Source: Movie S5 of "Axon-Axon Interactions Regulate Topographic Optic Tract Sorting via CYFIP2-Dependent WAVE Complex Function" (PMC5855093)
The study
The authors use zebrafish and Xenopus embryos to study how retinal ganglion cell (RGC) axons are sorted in the optic tract, and what the protein CYFIP2 does in axons. CYFIP2 is known from other work to bind both RNA-protein particles and an actin-regulating complex.

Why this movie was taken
To look at CYFIP2 and RNA together in a living axon. Xenopus laevis embryos were co-injected with DNA encoding CYFIP2-GFP and with Cy3-UTP, which labels endogenous RNA; retinal explants were then cultured. One stretch of RGC axon shaft is shown in three stacked panels: top, CYFIP2-GFP (green); middle, Cy3-labelled RNA (red); bottom, merge. No knockdown or drug is stated. Spinning disk confocal, 60x; 1.45 s per frame, printed clock 0 to 59.45 s. Scale bar 2 µm. The white arrowhead was added by the authors to mark a spot of interest. The frames do not label which end faces the growth cone.

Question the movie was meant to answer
How are CYFIP2-GFP and labelled RNA distributed along the axon shaft over time, and what relation, if any, is there between the two signals?

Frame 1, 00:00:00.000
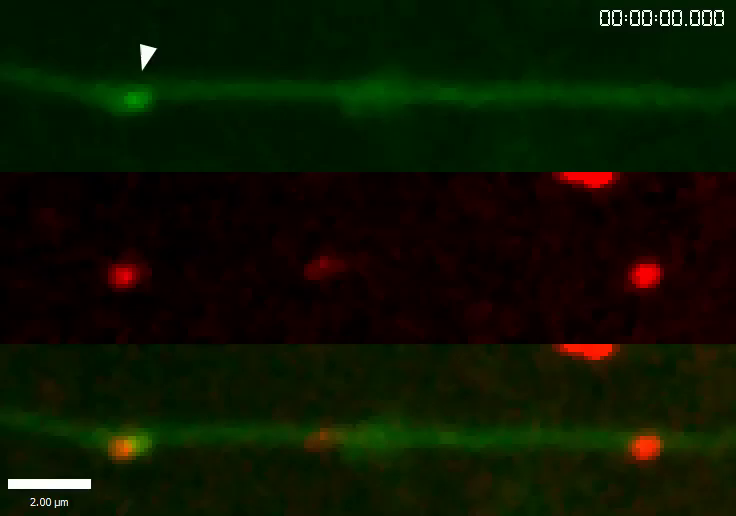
This is a stretch of retinal ganglion cell axon shaft, the thin cable linking the cell body to the growth cone. RNAs made in the nucleus reach distant axon regions packed with RNA-binding proteins into granules. In other neurons, motors carry these along microtubules, with pauses and reversals, and local translation supplies new protein far from the soma. CYFIP2 could take part in two ways: it binds RNA-protein particles, and it belongs to an actin-regulating complex. The movie asks whether CYFIP2 accompanies RNA; shared movement would be stronger evidence than overlap in one frame.

At the start, CYFIP2-GFP fills the shaft as a faint, continuous pool, with one compact concentration at the arrowhead and a broader, diffuse accumulation in a mid-shaft swelling, probably a varicosity with more cytoplasm. The RNA is instead gathered into discrete granules. One largely overlaps the arrowheaded CYFIP2 punctum, its centre about 0.3 µm away, so the two may share a particle or simply be neighbours. A dimmer, elongated granule borders the swelling, and a bright one farther along has no matching CYFIP2 peak. Association is therefore selective at this moment. The intense RNA signal off the shaft lies outside this axon, and its source is unknown. Motion cannot yet be judged.

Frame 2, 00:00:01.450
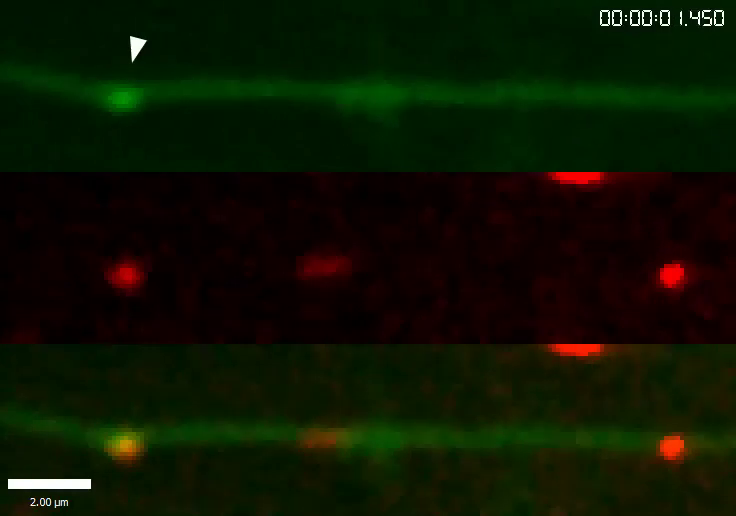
The RNA granules in this axon behave independently. The bright granule far from the arrowhead moves about 0.6 µm along the shaft, away from the arrowheaded punctum, at roughly 0.4 µm/s. Drift of the axon cannot explain this, because the granule beside the swelling stays put, though it looks slightly more stretched. The speed fits motor transport on microtubules, but one step cannot exclude a random jump. No CYFIP2-GFP peak travels with this granule, so any CYFIP2 it carries is too little to stand out from the shaft pool.

At the arrowhead, the CYFIP2 punctum shifts about 0.3 µm while its RNA partner barely moves, and their centres now lie within about 0.1 µm. CYFIP2 may have closed in on the RNA. Equally, one jittering particle would look split if the two channels were captured in sequence. The closer overlap strengthens the case for a shared particle, but the pair has not yet travelled together.

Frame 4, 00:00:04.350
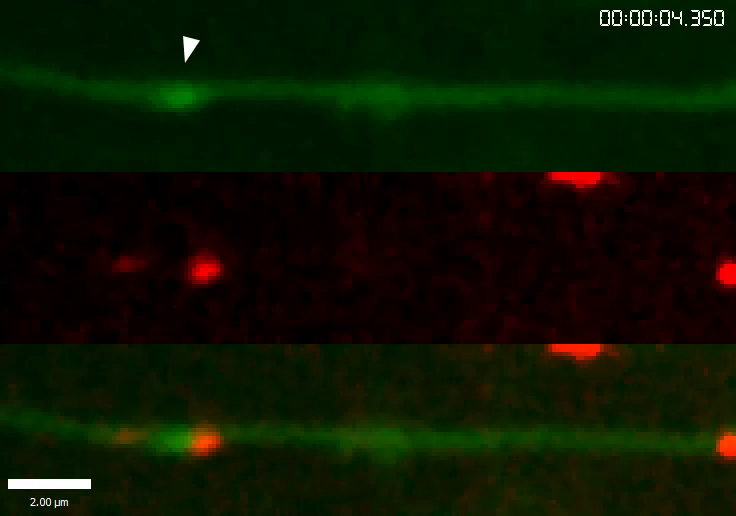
The CYFIP2 punctum and its RNA granule now appear to run along the shaft together. After barely moving until 2.9 s, CYFIP2 advances about 1.4 µm and the RNA about 1.7 µm in one 1.45 s step, roughly 1 µm/s. This pause followed by a run fits motor transport on microtubules and strengthens the case for a shared cargo. The RNA leads by about 0.6 µm, which could be two adjoining cargoes, or one moving particle imaged in the two channels in sequence.

The far granule likewise pauses, then runs about 1.2 µm in the same direction without a CYFIP2 peak. The dim granule travels the opposite way, apparently passing the pair, so the axon carries bidirectional RNA traffic. Its second step would be fast, about 2 µm/s, and identities could have been exchanged near the crossing, though brightness and elongated shape favour this reading. The swelling's CYFIP2 stays put, ruling out drift of the whole axon.

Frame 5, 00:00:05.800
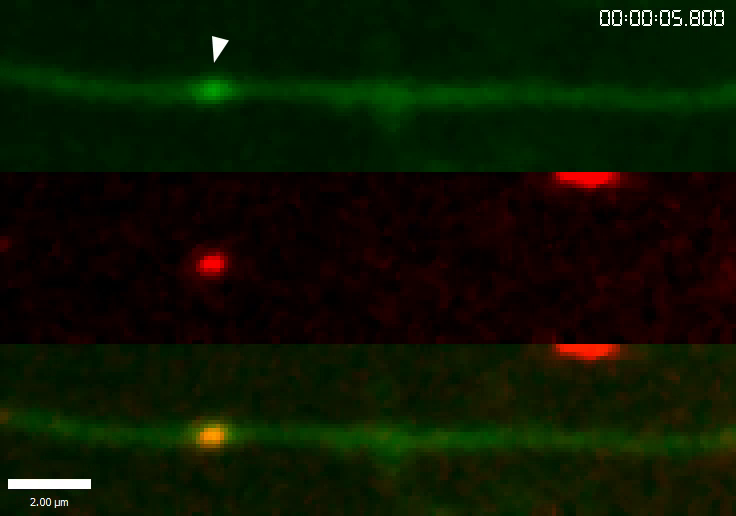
The CYFIP2 punctum and RNA granule now look like one cargo that has slowed after its run. CYFIP2 advances another 0.8 µm, but the RNA only about 0.2 µm, so their centres coincide. Both also shift slightly across the shaft in the same direction. A gap that opens during fast movement and closes on slowing is what sequential capture of one particle would produce. This favours a shared particle over two adjoining cargoes, although a trailing CYFIP2 particle catching up remains possible. The motor has probably paused or partly disengaged.

The far RNA granule is no longer visible, most likely because it continued out of the imaged stretch. A faint RNA signal on the shaft at the opposite edge is probably the dim granule, about 3 µm farther along. That again implies roughly 2 µm/s, supporting the earlier reading of fast, opposite-directed transport. CYFIP2 in the swelling remains in place, so it behaves as a local accumulation rather than moving cargo.

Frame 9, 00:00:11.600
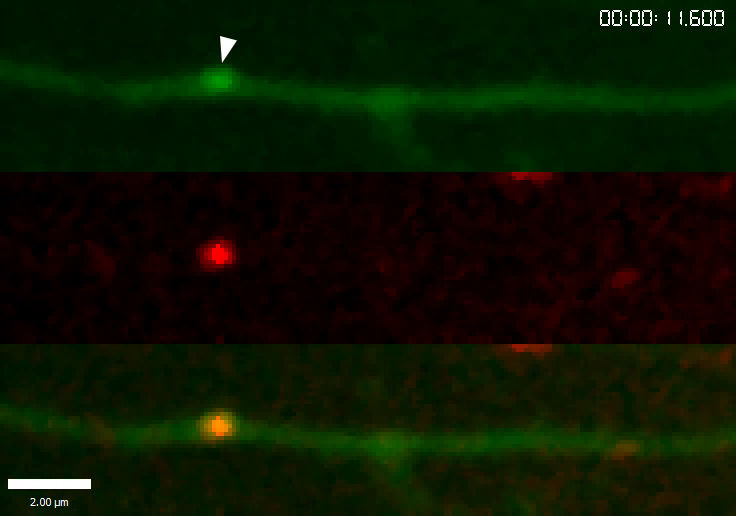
The CYFIP2 punctum and RNA granule stay together and shuttle in place rather than resuming a run. Both step back about 0.3-0.4 µm by 8.7 s, then regain that ground, ending within 0.2 µm of where they began. At 7.25 s, just before stepping back, the RNA lies about 0.2 µm behind CYFIP2, whereas it led during the forward run. Two adjoining cargoes should keep their order, so this further favours one particle, though the offset is close to resolution. Opposing motors, loose tethering or local axon movement could produce the reversal. The shaft bows sideways here, so the 0.2 µm shift across it is probably not transport.

At the swelling, a CYFIP2-containing stub lengthens step by step into a thin process: it reaches about 1.1 µm from the shaft's midline at 5.8 s, 1.4 µm at 8.7 s and at least 1.7 µm by 10.15 s. Gradual growth from a visible stub favours an extending filopodium over one merely drifting into focus, so the swelling may be its base rather than the varicosity I suggested. A dim RNA granule now lies on the far shaft, without a CYFIP2 peak; its origin is uncertain.

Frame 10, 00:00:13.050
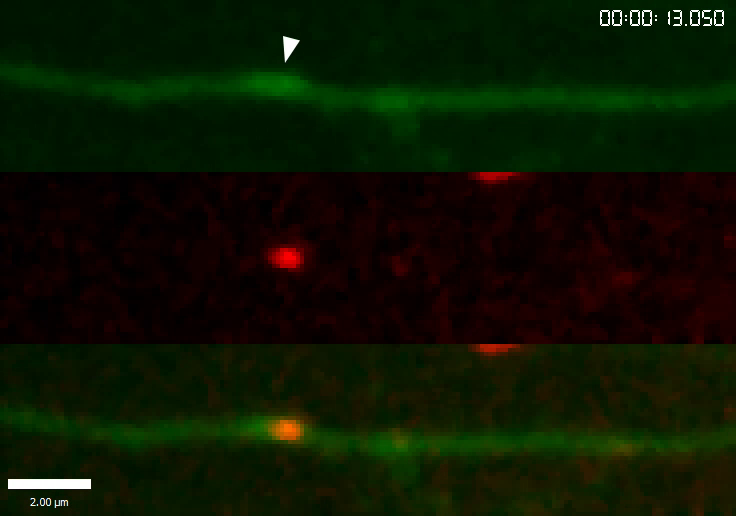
The CYFIP2 punctum and its RNA granule start a second run together, in the same direction as the first and toward the swelling. After several seconds of shuttling, the RNA advances about 1.7 µm and CYFIP2 about 1.4 µm in one 1.45 s step, again about 1 µm/s. The swelling and the dim far granule hold position, so axon drift cannot explain this. A motor, probably on microtubules, seems to have re-engaged, making the shuttling a pause rather than a lasting stop at a docking site.

CYFIP2 is drawn out along the shaft, with RNA near its leading end, about 0.2-0.3 µm ahead. Motion during exposure and sequential capture would smear and offset a single particle this way; CYFIP2 trailing an RNA-rich core is also possible. Repeated pausing and running together makes chance overlap unlikely.

The thin process beside the swelling is fainter, through retraction or defocus, so whether it is a filopodium remains open.

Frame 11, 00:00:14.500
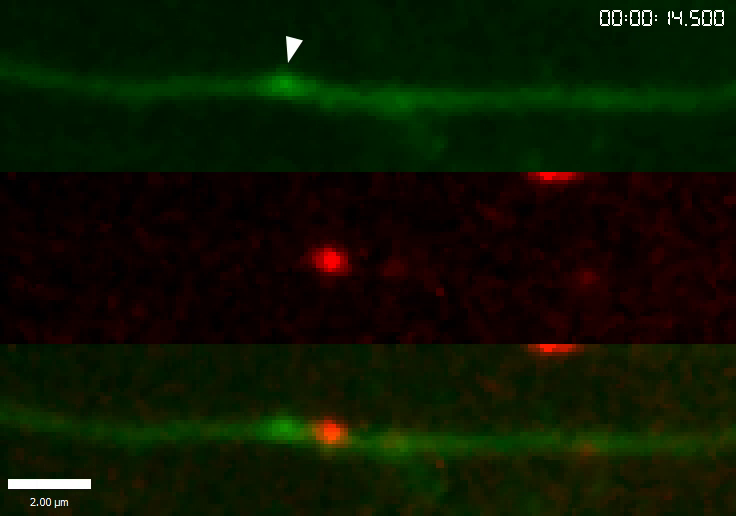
The RNA granule keeps running, but CYFIP2 now appears to lag behind it. RNA advances about 1.1 µm (roughly 0.7 µm/s) toward the swelling, while the CYFIP2 peak shifts only about 0.2 µm and becomes compact again, leaving a gap of about 1.1 µm, the widest so far. CYFIP2 sits almost exactly where RNA was one frame ago. A single particle that paused there during the CYFIP2 exposure, then ran before the RNA exposure, would look like this, but it would have to move faster than the average. Otherwise the two have separated, so this frame weakens the shared-particle case until CYFIP2 is seen to catch up or stay.

The dim far granule moves about 0.9 µm the opposite way, consistent with bidirectional RNA traffic. The intense RNA signal outside this axon shifts about 1.4 µm parallel to the shaft, so it may be cargo in a neighbouring axon. The thin process shows again, favouring earlier defocus over full retraction.

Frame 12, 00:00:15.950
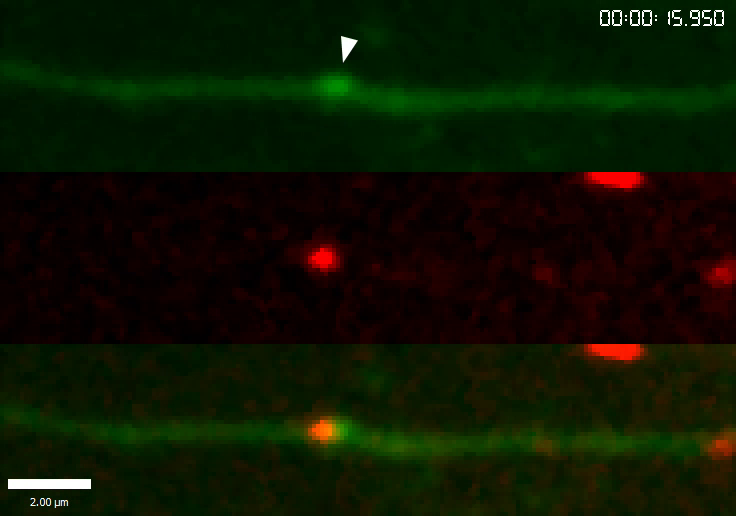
CYFIP2 catches up with its RNA granule, so the separation in the last frame did not last. CYFIP2 advances about 1.3 µm (roughly 0.9 µm/s) toward the swelling, while the RNA stops and slips back about 0.2 µm. They overlap again, with CYFIP2 now about 0.3 µm ahead. If CYFIP2 is captured first, one particle that ran, stalled and began stepping back would give both last frame's wide gap and this reversed order, as in the earlier shuttling. This restores support for a shared cargo, though two linked or neighbouring particles that stretch apart and rejoin are not excluded. The motor has probably paused or met opposing pull.

The dim RNA granule moves about 1 µm the opposite way, continuing its run at about 0.7 µm/s. A brighter RNA granule appears at the far edge of the shaft without a CYFIP2 peak; it may be the earlier far granule returning or a new arrival. RNA outside this axon travels another 1.5 µm, supporting directed transport in a neighbour.

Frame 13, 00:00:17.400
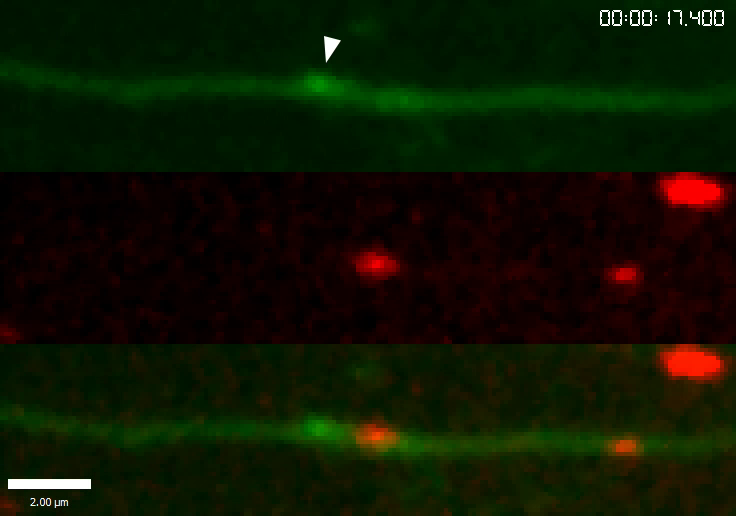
The RNA granule runs on without its CYFIP2 punctum, testing the shared-cargo idea again. RNA advances about 1.3 µm into the swelling (roughly 0.9 µm/s), looking dimmer and stretched along the shaft as a particle moving during exposure would, while CYFIP2 steps back about 0.4 µm. Their 1.4 µm gap is the widest yet. However, CYFIP2 now sits within about 0.1 µm of where RNA was one frame ago, as it has for three frames. One particle imaged for CYFIP2 first, then running before the RNA exposure, would do this, but real separation remains possible. The swelling's own CYFIP2 pool could also hide any portion carried by the RNA.

A granule on the far shaft, again without a CYFIP2 peak, is probably the edge one moving about 2.3 µm toward the swelling (1.6 µm/s); the dim one has vanished, so identities could be swapped. RNA outside the axon travels another 1.9 µm, continuing its directed run.

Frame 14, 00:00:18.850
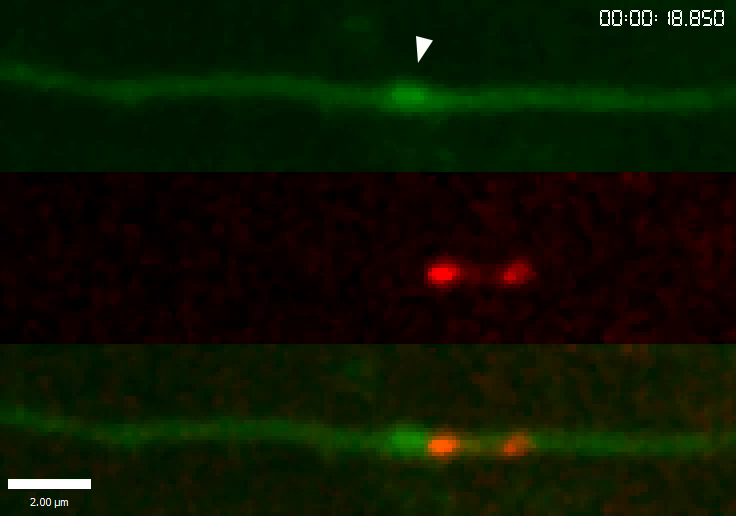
CYFIP2 rejoins the run, so the wide gap in the last frame was not a lasting separation. The punctum leaves its former site, where only the even shaft pool remains, and a brighter, compact CYFIP2 peak now sits in the swelling, about 2.2 µm on (1.5 µm/s). RNA advances about 1.6 µm (1.1 µm/s) and still leads by 0.8 µm. CYFIP2 lies midway between the RNA's last and present positions, as one steadily moving particle imaged in sequence could. However, the swelling's own CYFIP2 adds to this peak and may bias its position, and two linked cargoes remain possible.

The far granule, without a CYFIP2 peak, probably runs about 2.6 µm toward the pair (1.8 µm/s), so opposing traffic converges to within 1.8 µm. An exchange of identities would require faster motion, making it less likely. The intense RNA outside this axon is gone, probably carried out of view.

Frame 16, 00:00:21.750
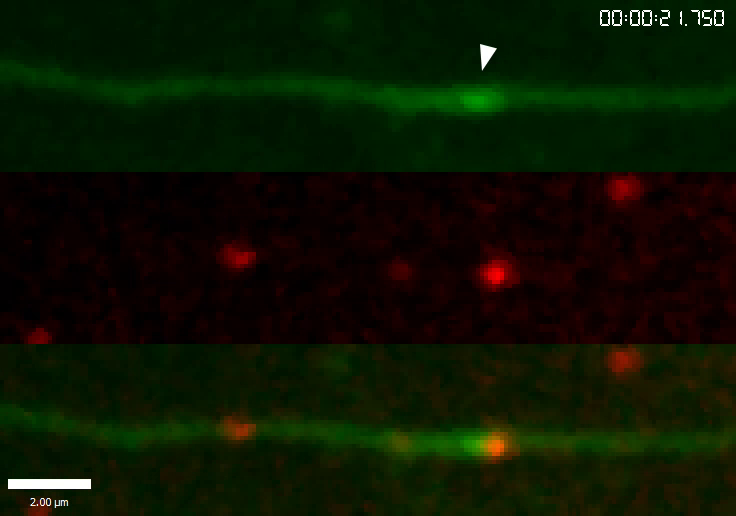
CYFIP2 and its RNA granule travel together through and past the swelling, the clearest sign so far of a shared cargo. CYFIP2 advances about 1.2 µm and closes almost completely on the RNA, which moves only about 0.4 µm. Both then continue 0.5-0.8 µm, and the RNA again leads, by about 0.4 µm. A gap that shrinks when the RNA slows and reopens when it speeds up fits one particle imaged in sequence, although two linked cargoes remain possible. The swelling keeps only diffuse CYFIP2, so its compact peak in the last frame was mainly the travelling punctum.

The opposing granule probably passes the pair, covering about 3.1 µm and then 3.6 µm (2.1-2.5 µm/s). CYFIP2 stays with the brighter granule and does not turn back with the dimmer one, so the association looks selective. An exchange of RNA identities at the crossing remains possible, and a faint RNA signal left near the swelling makes the dimmer granule's later track less certain. Passing within so thin a shaft suggests separate microtubule tracks.

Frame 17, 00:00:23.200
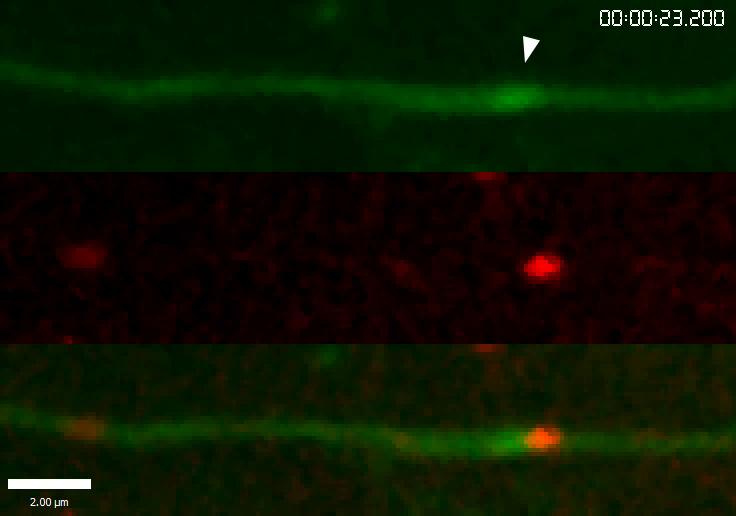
The CYFIP2 punctum and its RNA granule keep running together beyond the swelling, now well clear of its diffuse CYFIP2 pool, so that pool can no longer mimic the association. CYFIP2 advances about 0.9 µm and RNA about 1.1 µm (0.6-0.8 µm/s), and the RNA lead widens to about 0.6 µm. CYFIP2 again lies almost midway between the RNA's last and present positions. One steadily moving particle imaged second for RNA, roughly half a frame later, would do this, and its stretched CYFIP2 signal fits motion during exposure. A CYFIP2-rich tail behind an RNA-rich front is still possible.

The opposing granule probably continues for about 3.8 µm (2.6 µm/s), dimmer and stretched, without a CYFIP2 peak. Faster, apparently less interrupted movement suggests a different motor or load, though neither is identified here. The faint RNA near the swelling stays put while dimming, making it more likely a separate, stationary granule.

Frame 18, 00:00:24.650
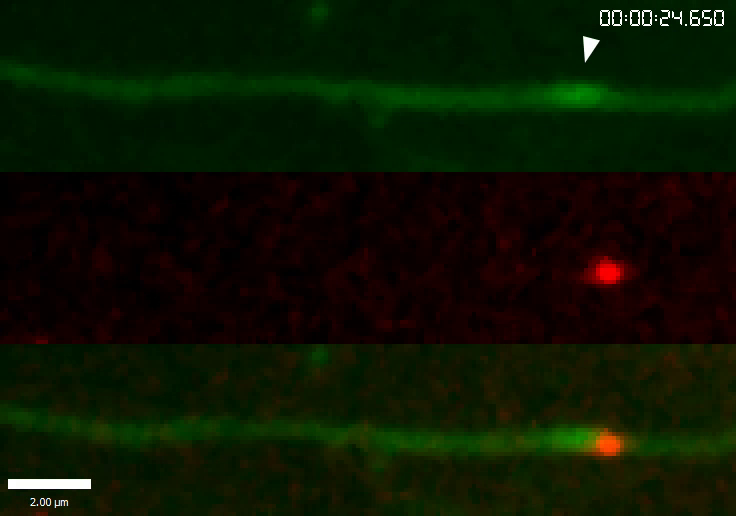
The CYFIP2 punctum and its RNA granule keep running together, now faster and farther from the swelling. CYFIP2 advances about 1.5 µm and RNA about 1.6 µm (1.0-1.1 µm/s), matching the first two runs, so the motor has probably re-engaged fully after the slower step before. The RNA lead grows slightly to about 0.7 µm, and CYFIP2 again lies near the midpoint of the RNA's last and present positions, as one steadily moving particle imaged in sequence would. The RNA now looks compact while CYFIP2 stays stretched, so the granule may have slowed by the time RNA was captured; if so, CYFIP2 should close the gap next. A trailing CYFIP2-rich part remains possible.

The opposing granule is gone, as expected if it kept its speed and left this stretch. The faint RNA near the swelling has faded into background, so its identity stays unsettled. The short CYFIP2-containing process at the swelling shows again, supporting a persistent small protrusion passing through focus.

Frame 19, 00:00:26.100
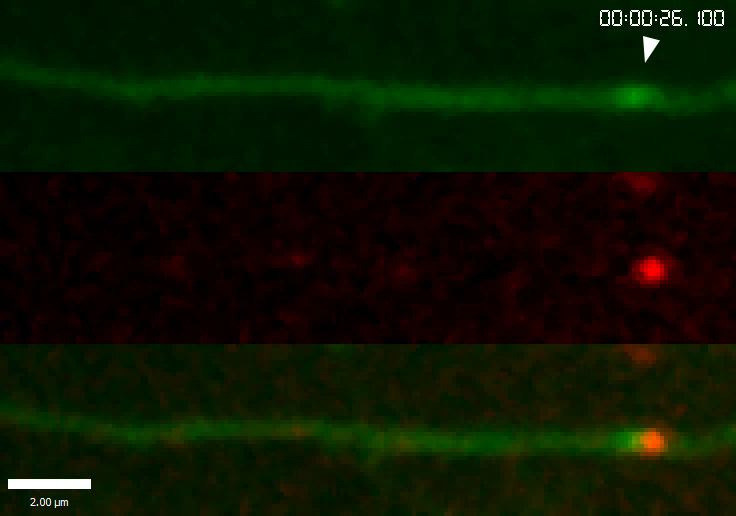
The CYFIP2 punctum and its RNA granule continue their run together, and CYFIP2 narrows the gap as the last note predicted. RNA advances about 1.1 µm (roughly 0.75 µm/s), slower than in the previous step, while CYFIP2 covers about 1.35 µm (0.9 µm/s). The RNA lead therefore shrinks from about 0.7 to 0.4 µm, and CYFIP2 becomes compact again, as expected if the cargo is slowing. CYFIP2 still lies close to midway between the RNA's last and present positions, so one particle imaged in sequence explains both the offset and its change. Two linked particles with some slack could do the same. The motor probably remains engaged, with brief slowing rather than a full pause.

A faint RNA signal appears on the shaft before the swelling, without a CYFIP2 peak; it is too near background to call a granule yet. RNA also reappears outside this axon, perhaps cargo in a neighbour, though its source is still unknown.

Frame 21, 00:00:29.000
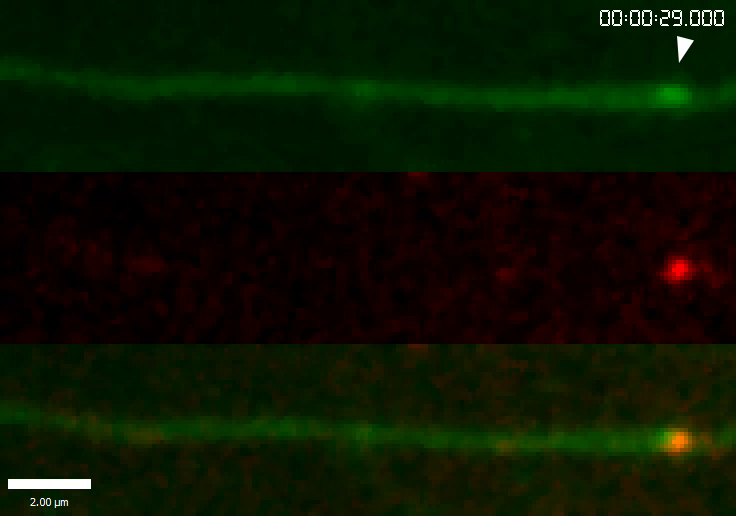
The CYFIP2 punctum and its RNA granule keep going the same way, but their run winds down and they come together as one compact spot. RNA advances about 0.3 µm in each step (0.2 µm/s), while CYFIP2 covers about 0.65 µm and then 0.3 µm. The RNA lead falls from about 0.4 µm to 0.1 µm and stays there, within resolution. Over this run the lead has shrunk roughly in proportion to speed, as expected for one particle imaged for RNA about 0.7 s, half a frame, after CYFIP2. Two tightly linked particles remain possible. The motor has probably partly disengaged or met resistance, as before the earlier pauses.

The faint RNA before the swelling may be a real granule moving the opposite way, about 2.5 µm and then 1.2 µm, without a CYFIP2 peak, though it remains close to background. RNA outside this axon also travels opposite to the pair, at about 1.7-2.1 µm/s parallel to the shaft, which strengthens the case for cargo in a neighbouring axon.

The short CYFIP2-containing protrusion at the swelling creeps about 0.3 µm backward, against the pair's direction, at roughly 0.1 µm/s.

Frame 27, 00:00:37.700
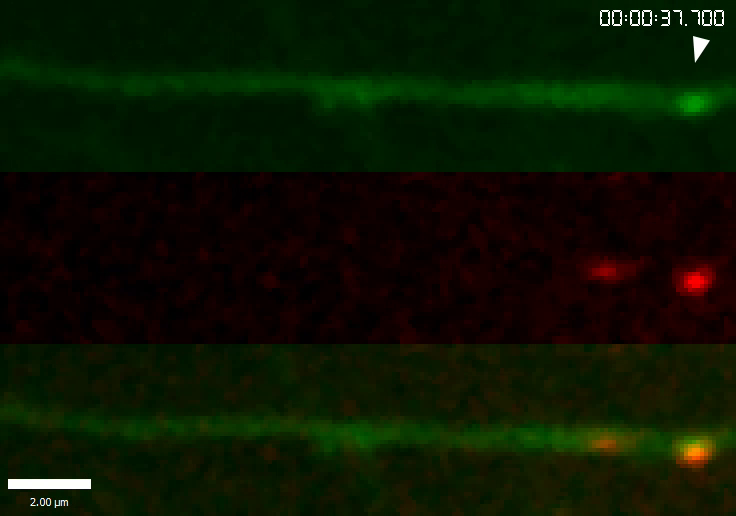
The CYFIP2 punctum and its RNA granule enter a long shared pause. They advance about another 0.5 µm by 30.45 s, then slip back 0.2-0.3 µm and barely move from 34.8 s. RNA leads during the advance, CYFIP2 lies slightly ahead as they slip back, and once they stall their centres agree within about 0.1 µm. That reversal and loss of offset again favour one particle imaged in sequence, though two tightly linked particles remain possible. The cargo now sits about 0.2 µm toward one side of the shaft; a motor held in check, disengagement or local tethering could explain the stall.

A dimmer RNA granule enters from the far edge and passes the stalled pair, covering about 3 µm in one step (2.0-2.1 µm/s), the direction and speed of the earlier opposing traffic. It has no CYFIP2 peak and does not dislodge the pair, supporting selective association and probably separate tracks within the shaft.

The CYFIP2-containing protrusion at the swelling keeps creeping backward, about 0.75 µm by 34.8 s (0.1 µm/s), then pauses. From 36.25 s a second bulge rises beside it, about 0.9 µm nearer the pair. The cargo holds still after 34.8 s, so the bulge is local shape change, probably actin-based, rather than drift. No RNA granule sits at its base as it appears.

